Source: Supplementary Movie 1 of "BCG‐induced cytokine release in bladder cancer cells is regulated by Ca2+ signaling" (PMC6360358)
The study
BCG (Bacillus Calmette-Guérin), an attenuated strain of Mycobacterium bovis, is put into the bladder to treat superficial bladder cancer. The authors apply a clinical BCG preparation to cultured bladder cancer cells and study calcium and cytokines in them.

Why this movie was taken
It is part of the basic test of whether BCG influences cytosolic calcium. The cells are T24, a human line from a poorly differentiated (grade III) bladder carcinoma, loaded with the calcium-sensitive dye Fluo-3/AM (fluorescence rises with cytosolic calcium). BCG is added to the bath at 300 s; the time before that is baseline. Single panel, confocal, 20x lens, at 37 °C. The image is in false colour, apparently from black and purple (low) through blue and green to yellow and red (high), but the scale is not stated. One frame every 5 s (0.2 Hz); the printed clock runs from 0 to 2165 s. No scale bar.

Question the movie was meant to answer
Does cytosolic calcium in these cells change after BCG is added, and if so, when, in which cells and with what time course?

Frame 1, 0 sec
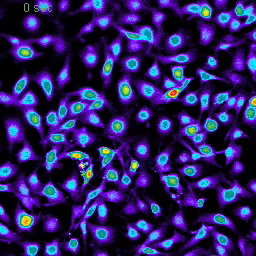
These T24 bladder carcinoma cells are at rest, five minutes before BCG arrives. They grow as a loose, subconfluent layer of spindle-shaped and polygonal cells, many touching or reaching neighbours by thin processes, as expected of a poorly differentiated line. Cells like these generally hold cytosolic calcium near 100 nM by pumping it out across the plasma membrane and into the endoplasmic reticulum. Receptor signalling can raise it within seconds, through IP3-triggered store release and calcium entry, and such rises can drive transcription of cytokine genes. The experiment asks whether BCG, by touching the cells or through something soluble in the preparation, engages that machinery.

Most cells show low to moderate Fluo-3 signal, strongest over the cell centre, probably the nuclear region, and weak in the thin margins. That pattern probably reflects cell thickness and Fluo-3's tendency to fluoresce more in the nucleus, rather than a true calcium gradient. A few cells are much brighter; they may have higher calcium, more dye or a rounder shape, and a single-wavelength dye cannot separate these in one frame. The small, very bright fragments beside two bright cells may be dying-cell debris. Each cell's own baseline must therefore be the reference, and spontaneous activity cannot yet be judged.

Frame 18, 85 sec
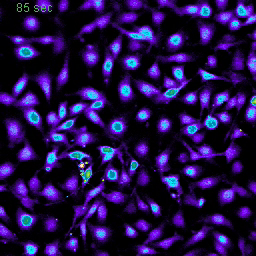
With BCG still more than three minutes away, the T24 cells show no calcium spikes or spreading wave in the frames sampled. Instead, Fluo-3 fades smoothly in nearly every cell, with no visible order between neighbours. The brightest spindle cells drop by several steps of the scale, and dim cells dim further, yet the ranking is largely kept. This makes it likelier that the bright cells simply hold more dye or are thicker, and were not caught at the top of a calcium transient.

So synchronous a decline probably reflects mostly bleaching by repeated scanning or slow focus drift, with some dye export possible at 37 °C. The debris stays bright and a few new specks appear, which fits a shift in focal plane, though such particles may also drift. A real fall, as cells pump out calcium raised by handling, cannot be excluded. Any BCG response must therefore be judged against each cell's falling baseline.

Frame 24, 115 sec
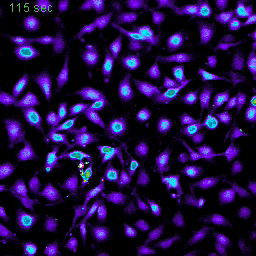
The T24 cells remain quiet. Over these 30 s of baseline, sampled every 5 s, no cell shows a clear calcium spike, oscillation or spread to a neighbour. A typical store-release transient lasts tens of seconds and should have been caught; very brief or local calcium puffs could still be missed. Resting leak into the cytosol therefore seems balanced by pumping, with little spontaneous receptor signalling.

The Fluo-3 decline has become much shallower. Many cells barely change, some dim slightly, including a few toward the lower edge, and a couple of the brightest neighbours near the debris stay level or rise marginally, within frame-to-frame flicker. A flattening decay fits slowing bleaching, focus settling after a drift, or calcium levelling off after handling; these frames cannot separate them. The debris specks flicker while the cells stay steady, so they do not report cell calcium. The steadier baseline would make a later BCG-evoked rise easier to recognise.

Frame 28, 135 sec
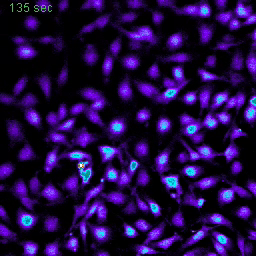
The T24 cells give no sign of a shared calcium response, and BCG is still 165 s away. Cells on opposite sides of the layer change in opposite directions: at 120 s cells toward the upper left brighten while those toward the lower right almost fade out, and by 135 s this has reversed. Thin processes blur and sharpen along with the signal, so the confocal plane is probably tilting or shifting through the cells; a calcium wave would not be expected to do this. These shared swings set the size of change that focus alone can impose on resting cells, and a later response would have to exceed it or differ between neighbours.

One roundish cell in the right-hand cluster breaks the pattern. It holds its level at 120–125 s while neighbours lose about a quarter to a third of their signal, then dips by about a fifth at 135 s as they recover. Since it does not rise clearly above its own earlier level, it is more likely a taller cell cut at a different height than a cell firing a spontaneous calcium transient.

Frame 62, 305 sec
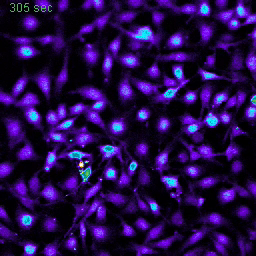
BCG has been in the bath for only about 5 s, and the T24 cells show no calcium response yet. No wave spreads and no cell newly fires by 305 s. The preparation may not have mixed fully, and bacteria probably need longer to settle onto cells, so this frame still serves as baseline.

The changes since 135 s look like imaging rather than calcium. By about 150–165 s cells on the upper left recover and their thin processes sharpen, while many on the lower right dim, as expected if the focal plane shifted back. From about 180 to 200 s cells brighten slightly, by under a tenth, and the empty gaps between them brighten too, which cytosolic calcium could not do. From 200 s the cells fade by nearly a fifth with outlines and processes intact; this fits bleaching or dye loss, though a slow fall in calcium remains possible.

Across 165–305 s, at 5 s intervals, individual cells stay remarkably quiet: only one lower-right cell shows a small rise near 295 s that might be a weak spontaneous event. The roundish cell in the right-hand cluster stays level throughout this steadier focus, which makes a taller cell the likelier explanation of its earlier behaviour. These cells therefore have little spontaneous firing against which to judge a response.

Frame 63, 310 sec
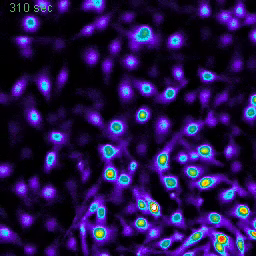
Ten seconds after BCG addition the first T24 cells raise cytosolic calcium. In one 5 s step, 22 of 132 traced cells exceed every Fluo-3 level they showed during the whole baseline, including its focus swings and its brighter start. A lower-central spindle cell goes from dim to near the top of the scale. Seventeen of the 22 lie toward the lower right, where other cells, some touching responders, stay level or dim. Such differences between neighbours favour calcium over a shared shift.

The focal plane has moved too. On the left, thin cells almost vanish, processes blur and the debris beside the two bright cells fades, while thicker cell bodies remain as soft domes, so falling signal there does not show falling calcium. Focus may also inflate some rises in taller cells and hide early responses on the left.

A rise this fast fits store release, probably IP3-driven and triggered by something soluble, by fluid shear or by released ATP, better than by bacteria that must first settle. T24 cells stretched mechanically raise calcium, and the ATP-degrading enzyme apyrase blocks much of that rise [PMC5867107], so disturbance during addition is a real alternative to BCG. The lower-right start could mark where the added fluid arrived first.

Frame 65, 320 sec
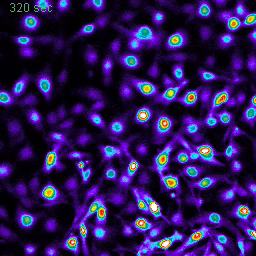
Calcium release spreads to many more T24 cells 10–20 s after BCG addition: about half of the traced cells are now clearly above their level before addition, and a few saturate the scale. The focal plane is still moving back, because thin processes sharpen and the debris beside the two once-bright cells reappears, but neighbours behave too differently for focus to explain the pattern.

The onset is scattered. A small cell just below the centre jumps from resting to near the top of the scale by 315 s. The small isolated central cell and several on the upper right climb mainly by 320 s, the commonest time of half-maximal rise. Some go from dim to near maximum beside neighbours that barely change.

The first responders already diverge. A lower-right cell near the top of the scale at 310 s loses more than half its signal by 320 s, while a cell a short distance away keeps climbing to 315 s and stays high. This looks like a brief transient being cleared, although focus may deepen the fall. It would suit cell-autonomous store release, with each cell differing in receptors, phospholipase C activity or IP3 sensitivity. Responses began mainly toward the lower right, but no front moves on from there cell by cell.

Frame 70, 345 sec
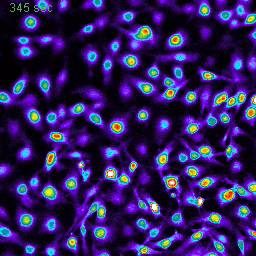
Individual T24 cells now fire well-resolved cytosolic calcium transients, 20–45 s after BCG addition. Focus looks steady, with thin processes holding their outlines, yet adjacent cells rise and fall at different times, so a focal shift cannot explain the pattern. Nearly 100 of 132 traced cells have responded by 345 s, most strongly around 325–330 s, when about 15 saturate Fluo-3.

Recruitment is staggered: a left-hand cell peaks around 330–335 s, another below it saturates at 335 s and a central cell at 340 s. The rounded cell to the right of the debris brightens briefly at 310 s, returns to near rest and saturates at 345 s, so some cells already fire twice. Upstrokes take about 5–10 s. The small cell below the centre that jumped at 315 s stays near the top until 340 s, then falls, and many early responders on the right are also dimming. The lower-central spindle cell, in contrast, remains saturated.

This fits cell-autonomous, probably IP3-driven store release followed by pumping, with thresholds differing between cells. Cells on the right tend to lead those on the lower left by 15–20 s, but near neighbours differ almost as much as distant cells, so there is no ordered wave. Without a vehicle control, BCG cannot be separated from the disturbance of adding it.

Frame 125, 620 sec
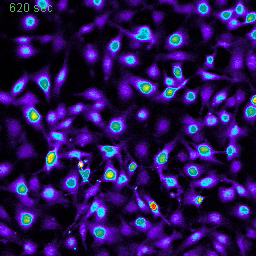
The first burst of calcium release largely ends by 390 s, when half the T24 cells are back near their level before addition, but a second, slower rise follows. From about 405 to 485 s the floor signal climbs again in about half the cells and in every part of the layer. Focus is steady and the gaps between cells do not brighten, so this is probably cytosolic calcium, sustained by entry across the plasma membrane or continuing release. It sinks only slowly to 620 s.

Cells now adopt distinct patterns. The isolated central cell saturates Fluo-3 from about 395 to 455 s, falls, and spikes once at 485 s. The lower-central spindle cell that fired at 310 s stays near the top almost without a break until 605 s. The rounded cell to the right of the debris, quiet since 360 s, fires again at 585–610 s, and a spindle cell in the upper right peaks at 360, 510 and 580 s while its neighbours change little. From about 500 s many raised cells ripple every 10–25 s, close to what one frame per 5 s can resolve.

Stimulated HEK293 cells likewise show plateaus, fast oscillations on a raised baseline or slower spikes, and modelling attributes much of this spread to differing phospholipase C activity [PMC12341962]. Activity this late is harder to blame on a brief addition disturbance alone.

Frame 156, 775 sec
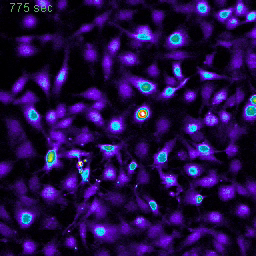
The T24 cells pass from a raised calcium plateau into asynchronous oscillation. Between 620 and 775 s the floor of the signal falls: nearly 40 cells sat well above their level before addition at the start of this interval, but only a handful do at its end. Firing nevertheless continues in about half the traced cells, most of them more than once, typically every 20–30 s.

A rounded cell in the upper right ripples about every 20 s, with one of its strongest peaks at 750 s. The lower-central spindle cell comes down from its long plateau and then spikes at about 675, 695, 725 and 745 s, so repeated release lies on top of a falling level. The isolated central cell stays low from about 500 to 765 s, then nearly saturates Fluo-3 at 775 s while its neighbours barely change. An upper-central cell and a right-hand spindle cell both peak near 670 s.

Falling plateaus with surviving spikes would fit declining calcium entry or IP3 drive, while stores still refill and release regeneratively. Many cells keep their outlines as they dim, so bleaching probably adds to the falling floor but cannot make the spikes. BCG's specific contribution still needs a vehicle control.

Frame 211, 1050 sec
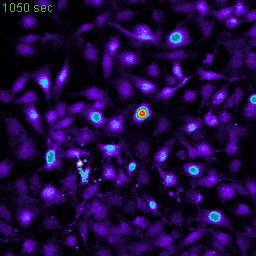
The T24 cells keep firing unsynchronised calcium transients 12 minutes after BCG addition, and more than half of those traced fire at least once between 775 and 1050 s. Their typical interval has lengthened to about 30–35 s, and individual cells differ widely. The isolated central cell fires at 775, 890 and 1050 s. With background Fluo-3 still falling, its last peak is almost as large as the first, so its stores probably refill and release regeneratively rather than run down.

Others cycle much faster: the rounded upper-right cell peaks about every 25 s, and a lower-left cell fires at 770, 805, 855, 930 and 1005 s. An upper-central cell changes from a ripple on a raised level to separated spikes, including 940 and 1005 s. A lower-right spindle cell, seen firing near 695 and 855 s, fires again at 1050 s. Adjacent cells often stay quiet, again favouring cell-autonomous release.

Such persistence probably needs continuing stimulation, from BCG or signals the cells release, and in HEK293 models long-lasting oscillation also needs some calcium influx [PMC12341962]. In other cells, repeated transients can activate NFAT and NF-κB, a plausible but untested link to cytokines here.

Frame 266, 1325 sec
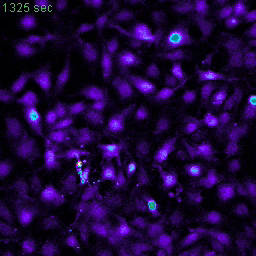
The T24 cells sustain asynchronous calcium release 17 minutes after BCG addition, but the rhythm keeps slowing: a typical interval is now about 40 s, and fewer cells are active at any moment. The rounded upper-right cell, which had cycled about every 25 s, now fires at 1090, 1140, 1205, 1230 and 1325 s with flat stretches between. The isolated central cell fires once, at 1255 s, about 200 s after its last spike.

A right-hand polygonal cell fires in two bouts, near 1140–1165 and 1275–1295 s, and is silent between. The cell touching it spikes roughly every 35 s. The two coincide near 1145 s, but their rhythms differ too much for contact to lock them together. Across the layer, close neighbours are no more correlated than distant cells. This is expected if each cell runs its own IP3 release and refilling loop.

Other cells follow slower cycles: a left-hand cell flares at 1195 s after about 230 s of quiet, and a lower-left cell fires at 1085, 1160 and 1275 s. Quiet cells' Fluo-3 now changes little, suggesting a flatter baseline. Slowing would fit a weakening drive or smaller calcium entry; persistent receptor stimulation, possibly by BCG or by ATP that cells release, could maintain what remains.

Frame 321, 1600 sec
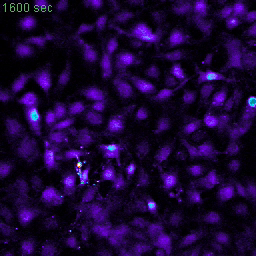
The T24 cells are still running independent calcium release 21 minutes after BCG addition, at a lower rate, with a typical interval near 50–65 s. One elongated cell on the left fires at 1330, 1355, 1380, 1425–1445, 1500 and 1585 s, so its stores must still be releasing and refilling. A left-hand cell fires strongly at 1370 and 1520 s, while the cell below it keeps a faster rhythm of about 30–60 s.

Slow cyclers are still working. The isolated central cell fires at 1445 s, 190 s after its last spike, and the rounded upper-right cell at 1395 and 1530 s. The rounded cell to the right of the debris has not fired strongly since about 610 s, yet rises to near the top of the scale at 1500 s. Long silence therefore does not mean that a cell's drive or stores are exhausted.

Activity is low at 1460 s and more widespread at 1510 s, but the responders are scattered among quiet cells, and such coincidences are no commoner than chance overlap would give. Not every bright cell is oscillating: a rounded right-edge cell is bright in every frame, and it was already bright before BCG. It therefore probably holds more dye or is injured rather than responding.

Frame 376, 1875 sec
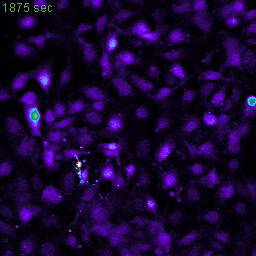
The T24 cells keep firing independent calcium transients 26 minutes after BCG addition, and their stores still release strongly. About 50 of 132 traced cells fire between 1600 and 1875 s, roughly two thirds of the number at 1050–1325 s, though fading dye may hide small spikes. The elongated left cell fires at about 1630, 1660 and 1735 s, then at 1850 and 1875 s, the last its strongest of this interval. A left-hand cell flares at 1650 and 1785 s, while the cell just below it fires at 1685, 1780, 1805 and 1820 s; these neighbours sometimes coincide but are not locked together.

At 1785 s more cells are active, including several scattered along the top and left, yet by 1830 s nearly all are quiet. Chance overlap explains this best, because coincident firing is no more frequent over the recording than independent cells would produce; a weak shared signal such as released ATP is not excluded.

The small isolated central cell fires again at 1775 s, 330 s after its previous spike, the longest of its intervals since 775 s. Its spike is still several times its resting level, so fewer releases rather than much weaker ones mark its decline. The rounded right-edge cell stays bright throughout, unlike the cycling cells.

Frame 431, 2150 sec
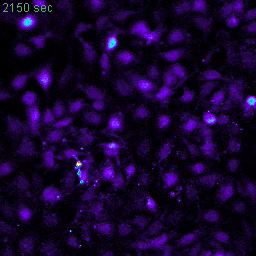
The T24 cells are still firing independent calcium transients nearly 31 minutes after BCG addition, close to the end of the recording, but at well under half the rate seen around 10 minutes. The elongated left cell, strong at 1875 s, fires again at 1990, 2060 and 2100 s. The upper-central spindle cell fires at 1935, 2060 and 2150 s, coinciding with it once and otherwise running on its own. The isolated central cell fires at 2080 s, 305 s after its previous spike. Others flare in turn: an upper-central cell and two left-hand cells near 1915–1920 s, and another on the left near 1955–1965 s. Stores therefore still refill and release, with no travelling wave.

The focal plane shifts by 2105 s: the upper-left cells dim together and the hazy group at the bottom fades. These shared losses cannot be read as calcium clearance. An upper-left cell rises sharply at 2125 s and is still bright at 2150 s while its neighbours only recover, so that rise is probably calcium.

Overall, staggered first responses led to a raised plateau, then fast oscillation, then rarer spikes, all unlike the quiet baseline. That suggests sustained but weakening stimulation, possibly by BCG, but attributing it to BCG needs a vehicle control.

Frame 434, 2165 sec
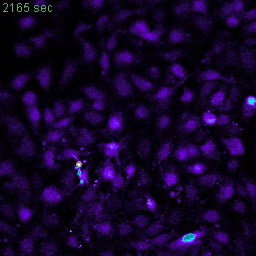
The T24 cells are still starting and ending calcium transients in the last 15 s. A lower-right spindle cell, resting at 2160 s, roughly triples its signal by 2165 s while its neighbours barely change. An upstroke within 5 s fits regenerative store release, probably through IP3 receptors, but recording stops before its decay.

Other transients end. Nearly every cell dims at 2155 s, by about a quarter on average, and most recover by 2165 s, a shared dip that points to focus. The upper-left and upper-central cells, strong at 2150 s, lose about 70% and stay low after that recovery, consistent with calcium being pumped away within 5–15 s. The plane has not fully returned, so milder losses, and the gains in two cells on the right, remain ambiguous.

Calcium activity therefore starts cell by cell from about 10 s after BCG addition, with most cells recruited by 45 s. It persists for 31 min, slowing from rapid oscillation to rare spikes. The timing supports an effect of adding BCG, but the movie has no vehicle control and identifies neither trigger nor calcium source.

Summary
T24 cells probably keep resting calcium low by pumping it out and into stores; IP3-triggered store release can raise it within seconds. From 0 to 305 s no clear calcium transient is visible: the cells mainly fade, with focus shifts and probably bleaching or dye loss. BCG enters at 300 s. At 310 s, 22 of 132 traced cells, mostly toward the lower right, exceed every level they showed before, although focus moves at the same time. By 345 s about 100 cells have responded, rising over 5–10 s at different times. The first burst largely ends by 390 s. A slower second rise follows in about half the cells, highest near 485 s, and one lower-central spindle cell stays near the top of the scale from 310 to 605 s. By 775 s most plateaus have collapsed into asynchronous oscillation, which slows to rare spikes that continue to 2165 s without an ordered wave. Repeated release, pump-driven clearance and store refilling would explain this, although the movie identifies neither calcium source nor receptor.

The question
Yes, cytosolic calcium changes after BCG addition, in most but not all cells: about 113 of 132 within 95 s. The earliest rises come at about 10 s, the commonest half-rise at 20 s, and most recruitment is over by 45 s. The time course has three parts: a staggered burst (310–390 s), a raised plateau with fast ripples (about 405–700 s), and separate spikes whose typical interval lengthens from about 25–30 s at 500–900 s to about 60 s after 1500 s. The quiet baseline supports a change linked to addition. Without a vehicle control, BCG cannot be separated from addition disturbance, and T24 cells do respond to mechanical stretch, largely through ATP [PMC5867107]. Focus shifts, fading and uncalibrated Fluo-3 prevent reliable amplitudes; the fastest ripples are near the 5 s sampling limit, and late small spikes may be lost in dim cells.

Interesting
First, touching cells fire independently: one of a right-hand pair fires in two bouts between 1050 and 1325 s while the other spikes about every 35 s, and close neighbours are no more correlated than distant cells. Gap-junction coupling may be weak, with each cell setting its own threshold; I am confident of the asynchrony, less of its cause. Dye transfer, single-cell calcium uncaging and ATP removal with apyrase would test it.

Second, the small isolated central cell fires at 775, 890, 1050, 1255, 1445, 1775 and 2080 s. Its spikes stay several times its resting level while its intervals lengthen from about 115 to over 300 s. Refilling stores with slowly weakening IP3 drive could do this; my confidence in the timing is high and in the mechanism moderate. Calcium-free medium, SERCA or store-operated entry blockers and washing BCG out would test it.

Third, single cells pass from plateau through fast ripples on a raised level to separate spikes. In stimulated HEK293 cells such patterns occur, and modelling links them to differing phospholipase C activity, with calcium influx needed for lasting oscillation [PMC12341962]. Falling drive in each T24 cell could produce the same sequence, but bleaching, dye loss and light stress also change with time. A ratiometric dye, phospholipase C inhibition, and vehicle and low-light controls would distinguish these.

